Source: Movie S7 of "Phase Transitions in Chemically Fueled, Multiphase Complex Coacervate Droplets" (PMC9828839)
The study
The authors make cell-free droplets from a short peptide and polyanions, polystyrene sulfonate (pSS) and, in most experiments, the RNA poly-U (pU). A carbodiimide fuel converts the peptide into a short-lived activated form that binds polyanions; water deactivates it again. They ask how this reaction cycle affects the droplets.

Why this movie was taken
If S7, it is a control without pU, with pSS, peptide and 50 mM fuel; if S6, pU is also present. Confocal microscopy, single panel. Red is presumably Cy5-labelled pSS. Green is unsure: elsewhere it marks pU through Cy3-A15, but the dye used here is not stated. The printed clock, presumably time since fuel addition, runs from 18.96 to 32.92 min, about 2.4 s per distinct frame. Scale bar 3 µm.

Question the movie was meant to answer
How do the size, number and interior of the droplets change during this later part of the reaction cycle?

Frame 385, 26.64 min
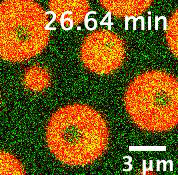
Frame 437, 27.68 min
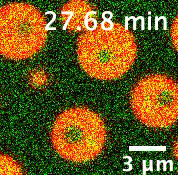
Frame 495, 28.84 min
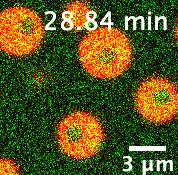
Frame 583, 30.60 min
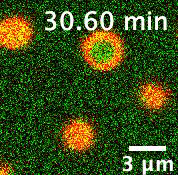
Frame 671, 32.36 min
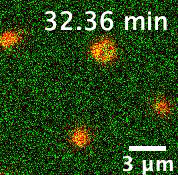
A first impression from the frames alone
The vacuole gains second dye as it swells, so its contents are loaded and not merely trapped. Seen: the core widens from about 1.2 µm (28.84 min) to 1.9 µm (30.60 min), roughly a fourfold rise in volume, while the droplet shrinks. Earlier pSS-poor vacuoles in other droplets held about 1.7-2 times the outside signal (26.64 min). This core reaches more than twice, then about 2.7 times, the outside level and exceeds its own shell. A sealed pocket that takes in only water would dilute as it grows. Inference: dye, and perhaps other solutes, is released inward from the dissolving wall and kept in the lumen, so the shell works as a one-way loader. Trapped solutes could also swell the core osmotically. This goes beyond the notes' reading of simple retention.

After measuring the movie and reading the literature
Swelling cavity in one droplet gains RNA
In one dissolving droplet, an inner cavity swelled without diluting its labelled RNA, so RNA probably kept entering it, much as the authors already propose; where that RNA came from was not tested, and the droplet as a whole lost RNA, so this is not a one-way trap.

What could not be tested comes first. There is no z-stack, no bleaching of pU in the vacuole and no matched movie; the no-pU control was not opened. Where the RNA comes from is therefore unknown.

The dye can be named. Figure 2h shows these same droplets, so this is Movie S6 and green is Cy3-A15 on the RNA pU.

In the main droplet the cavity swells while the droplet shrinks. Its central green goes from about 136 to 155-170 grey levels, with the outside near 60 and core red falling. A three-dimensional fit gives a radius of 0.78 to 1.04 um, a 2.3-fold rise in volume rather than fourfold. Until frame 515 the content is flat and concentration falls, just as a sealed pocket would behave. After that, concentration rises to 164 where a sealed pocket would reach about 97, and fitted content goes from 207 to 502. Simulated sealed and loaded droplets are told apart by the same code.

This is 1 of 4 cavities. The lower one gains concentration, 85 to 128, at nearly constant size; the right one dips and then rises late; the upper-left one does not rise.

The one-way reading is not supported. Both fitted droplets lose green overall, 67% and 46%, and wall green rises through the movie. Exchange of pU between wall and cavity fits best, though in the lower droplet the core/wall ratio climbs from 0.79 to 1.0, so constant partition is not the whole story. Wall release and influx from outside cannot be separated.

Three of 3 followed cavities collapse within one frame. In the main droplet green drops by about a quarter, but a small green core remains and no puff is seen outside. The volume lost matches the fitted cavity in the main droplet but not in the lower one (about 1.1 against 0.77 um), so early radii may be underestimated and the size of the gain is uncertain. A dip near frame 571 suggests focus wobble.

The paper already states and plots that pU enters the vacuole, with K about 2.2-3. A follow-up paper reports expulsion, collapse and a permeable shell, and DNA droplets show cavities swollen by material released from the dense phase. What remains is a time course in one cavity: RNA content rising while its droplet loses RNA. That is a modest refinement.

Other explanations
1. Sealed pocket swelling with water only. For: f445-515 fits it. Against: after f515 predicts about 97, observed 164±2. About 7% for the whole period.
2. One-way loader fed only by the dissolving wall. For: wall loss (about 3100 units) exceeds core gain (about 290); core/shell rises in lower. Against: droplets lose 46-67% of their dye overall; wall and outside sources cannot be separated. About 12%.
3. Out-of-plane shell light, bleed-through or focus wobble. For: non-monotonic content near f571, burst-volume mismatch in lower. Against: core green rises as core red falls, and late exceeds shell green in main; blur is in the fit. About 11%.
4. Dye brightness (quenching, FRET) rather than amount. Against: paper found little change over 4-30 mM pSS. Not tested here. About 5%.

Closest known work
Nearest: PMC9828839 (opened, the source): same movie and same claim that pU loads the vacuole; static profiles only. What is left: the time course in one swelling cavity, against whole-droplet loss.
PMC10582082 (opened in passages): similar peptide-pSS droplets; vacuolization on dissolution, expulsion of the interior and collapse, repeated; shell permeable to molecules that partition well; U15 and dextran sulfate inside equal outside. Differs: no pU enrichment in the lumen. The collapse seen here is therefore known.
PMC10275875 (opened in passages): DNA droplets whose vacuoles grow and pop through fragments released in the dense phase; lumen cargo inferred; enzymatic.
PMC9400878 (opened in passages): vacuoles about 10 min into a fuel cycle; no cargo measurement in the passage read.
PMC7560875 (search result only): RNA-containing active coacervates.

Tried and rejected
Half-maximum of the red dip for core size: blur-limited at 0.57-0.73 um, replaced by the 3D fit. Assuming core red 40 instead of 65 shifts core green by a few units, apart from one runaway fit in each set. Upper-left cavity: drifting, no rise. Green puff outside after collapse: no clear rise in the ring signal, so discharge to outside is inferred from the drop in droplet green only. Constant core/shell partition as a general rule: fails in the lower droplet. Possibility that this is the no-pU control: rejected by Figure 2h.

